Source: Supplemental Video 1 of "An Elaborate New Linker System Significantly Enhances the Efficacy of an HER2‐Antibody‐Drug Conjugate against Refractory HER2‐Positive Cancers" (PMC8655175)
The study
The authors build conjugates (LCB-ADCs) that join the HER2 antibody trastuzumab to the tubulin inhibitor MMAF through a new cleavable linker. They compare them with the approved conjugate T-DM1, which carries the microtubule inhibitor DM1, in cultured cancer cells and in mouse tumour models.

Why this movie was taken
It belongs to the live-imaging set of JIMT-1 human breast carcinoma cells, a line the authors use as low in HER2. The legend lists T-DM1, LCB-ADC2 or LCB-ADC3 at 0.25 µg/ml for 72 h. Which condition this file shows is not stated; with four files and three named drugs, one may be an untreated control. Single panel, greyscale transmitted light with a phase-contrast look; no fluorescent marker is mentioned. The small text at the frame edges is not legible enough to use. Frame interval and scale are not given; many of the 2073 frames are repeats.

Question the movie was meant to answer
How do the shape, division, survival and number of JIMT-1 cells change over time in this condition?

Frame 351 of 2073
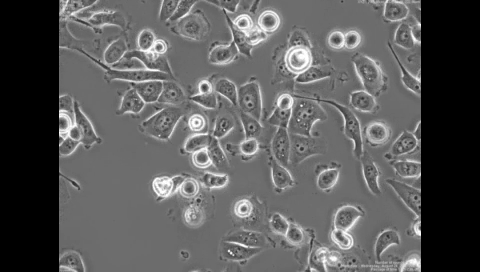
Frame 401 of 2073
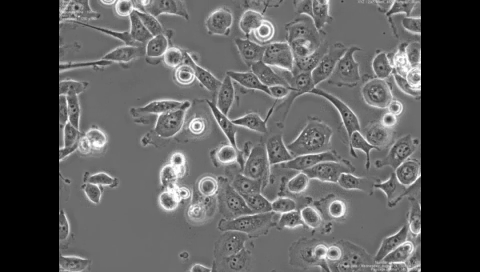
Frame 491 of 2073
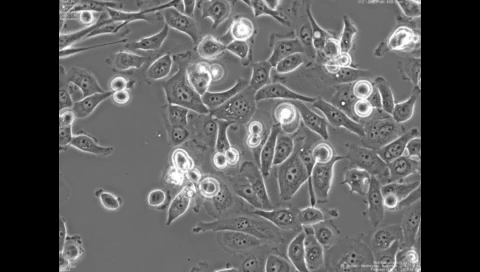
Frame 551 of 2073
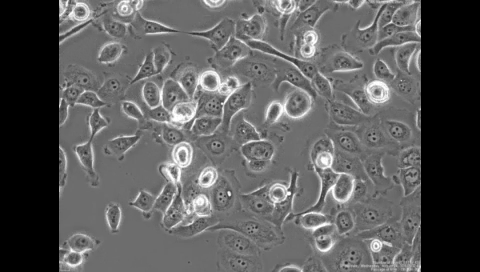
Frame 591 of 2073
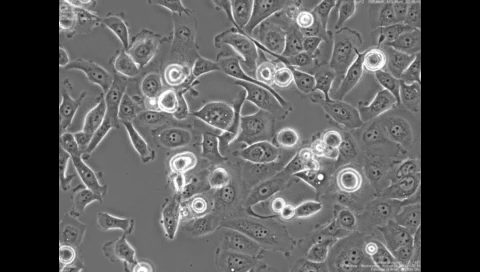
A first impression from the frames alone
A recurrent minority stays round for many hours amid promptly dividing neighbours, with several different fates. Seen: single cells stay refractile and round for about 6.5 to 16 h, if the file spans 72 h, while neighbours cleave within an hour or so. Some end as bubbly or granular masses (upper right by frame 1121, lower edge by 1386, beside the former gap by 1420). One disappears abruptly near frame 601, and others flatten without visible cleavage. Established: spindle poisons can cause prolonged mitosis followed by death or slippage. Inference: the population seems split into cells with working spindles and cells that stall, which could reflect uneven HER2, uneven drug uptake or pre-existing chromosomal instability. Treatment is unknown and chromosomes are unseen, so this is not evidence of a drug effect.

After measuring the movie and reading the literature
In an untreated culture, few cells stay round
This movie turns out to be the untreated control: most of its breast cancer cells round up and divide within about an hour, and the objects that stay round for many hours are largely debris or cells whose origin was not seen, with only two clearly seen to round up from a flat state and then fail to divide.

The treatment was thought unknown, but the supplement settles it. Page 4 shows labelled stills, and the Control still matches the first image of this movie, down to a dark crossed fibre at lower left. The other files match T-DM1, LCB-ADC2 and LCB-ADC3. What follows is untreated behaviour, and drug uptake cannot explain it.

Most cells round up and divide in about 40-100 minutes and fill the field over 72 h. Do some stay round for many hours? Partly. Of 23 tracks lasting 6 h or more, 6 are granular masses, 5 appear to be one small bright ball, 4 are unclear and 8 are intact round cells. Only 2 of the 8 were securely seen to round up from a flat cell. One loses its nucleolus, is round by 60.3 h and stays so to the end, about 11.5 h, while a look-alike neighbour rounds slightly earlier and appears to cleave at once. The other rounds at 42.2 h and blebs from 48 h. A third is round from about 22 to 29 h and bursts, but its entry is insecure.

A stricter check went against a large class. Of 75 automatic fresh roundings, 8 tracks lasted 3 h or more and only 1 was a sustained stall; several others were divisions whose daughters stayed round or cluttered scenes. None of the 8 intact cells was seen to divide late. The loss near frame 601 and flattening without cleavage were not confirmed.

In the T-DM1 movie one cell stays round 6.8 h and then divides, and another bursts after about 11 h, yet 0 of 6 fresh long tracks there is a clean stall. With LCB-ADC3, at least 4 of 13 are. Automatic durations separate the conditions poorly, and LCB-ADC2 (7/254 of 6.5 h or more) barely exceeds control (1/75), so I do not compare rates. Recordings are from separate dates.

Seen: rare prolonged rounding with death or no exit in view. Inferred: that 2 cells are mitotic stalls. Untested: chromosome state, HER2, instability and light damage. The source paper does not score this minority in what I read. Odd outcomes of division in untreated breast cancer cells are known (PMC5505699), so this is an ordinary case of a known kind.

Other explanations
1. Only perched, detached or dead cells, with no true mitotic stalling (about 22%). For: double halos, drift, debris, only 2 secure entries. Against: #1484 and #1266.

2. Cell-in-cell entry as the main cause (about 5%). For: #982 looks ringed by a spread cell; PMC5505699. Against: one focal plane cannot show internalisation; not scored.

3. Tracking artefact alone (about 5%). For: daughters and debris are linked into long tracks. Against: #1266 and #1484 are isolated and continuous in the strips.

4. Light damage from imaging every 10 min (about 3%). Not testable without an unilluminated field.

5. Drug effect: excluded for this file if the authors' panel labels are right. For other2 a T-DM1 contribution is not excluded.

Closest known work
Nearest opened: PMC5505699 (passages). Time-lapse of untreated adherent breast (MCF7) and colon cancer cells, in which mitotic cells enter neighbours and mostly die. Same: rare odd outcomes of division in an untreated breast cancer culture. Different: other line, internalisation proven there and not here.

PMC3219209 (opened, passages): T-DM1 causes aberrant mitoses, giant cells and apoptosis in JIMT-1 xenografts. Same line; drug-treated and fixed, so relevant to other2 and not to this control.

PMC8257792 (not opened, abstract only): spontaneous mitotic defects and slippage in oesophageal cancer cells and organoids by time-lapse; the closest idea, other tissue.

PMC3006339, PMC5997697 (not opened, abstracts only): death versus slippage under antimitotic drugs.

PMC8655175 (opened, keyword passages, two figures, supplement): source paper.

Left as new: only the duration and fate of 2 securely entered cells in untreated JIMT-1.

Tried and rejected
My earlier statement that the file-to-drug key could not be found was wrong: I had read the supplement as text only; the page image gives it.

Automatic durations do not separate conditions well. Fresh roundings of 6.5 h or more: control 1/75, T-DM1 1/39, LCB-ADC2 7/254, LCB-ADC3 6/63; of 4 h or more: 3/75, 5/39, 23/254, 10/63. Median track 1.00, 1.67, 1.00 and 1.67 h. LCB-ADC2 is hardly above the growing movies on this measure although arrest is plain by eye, so it is not used to compare rates.

The single-ring detector missed double halos and was replaced. The extender gave spans up to 63 h through debris and swaps; not used. #1484 was first read as a daughter cell; the zoom showed a separate neighbour. Tracing the pair for kinship failed before about 49 h. A check gave no output and a check stopped with an error.

Not run: chromatin, HER2 and viability tests (no such data); full hand scoring of all roundings in all four files.

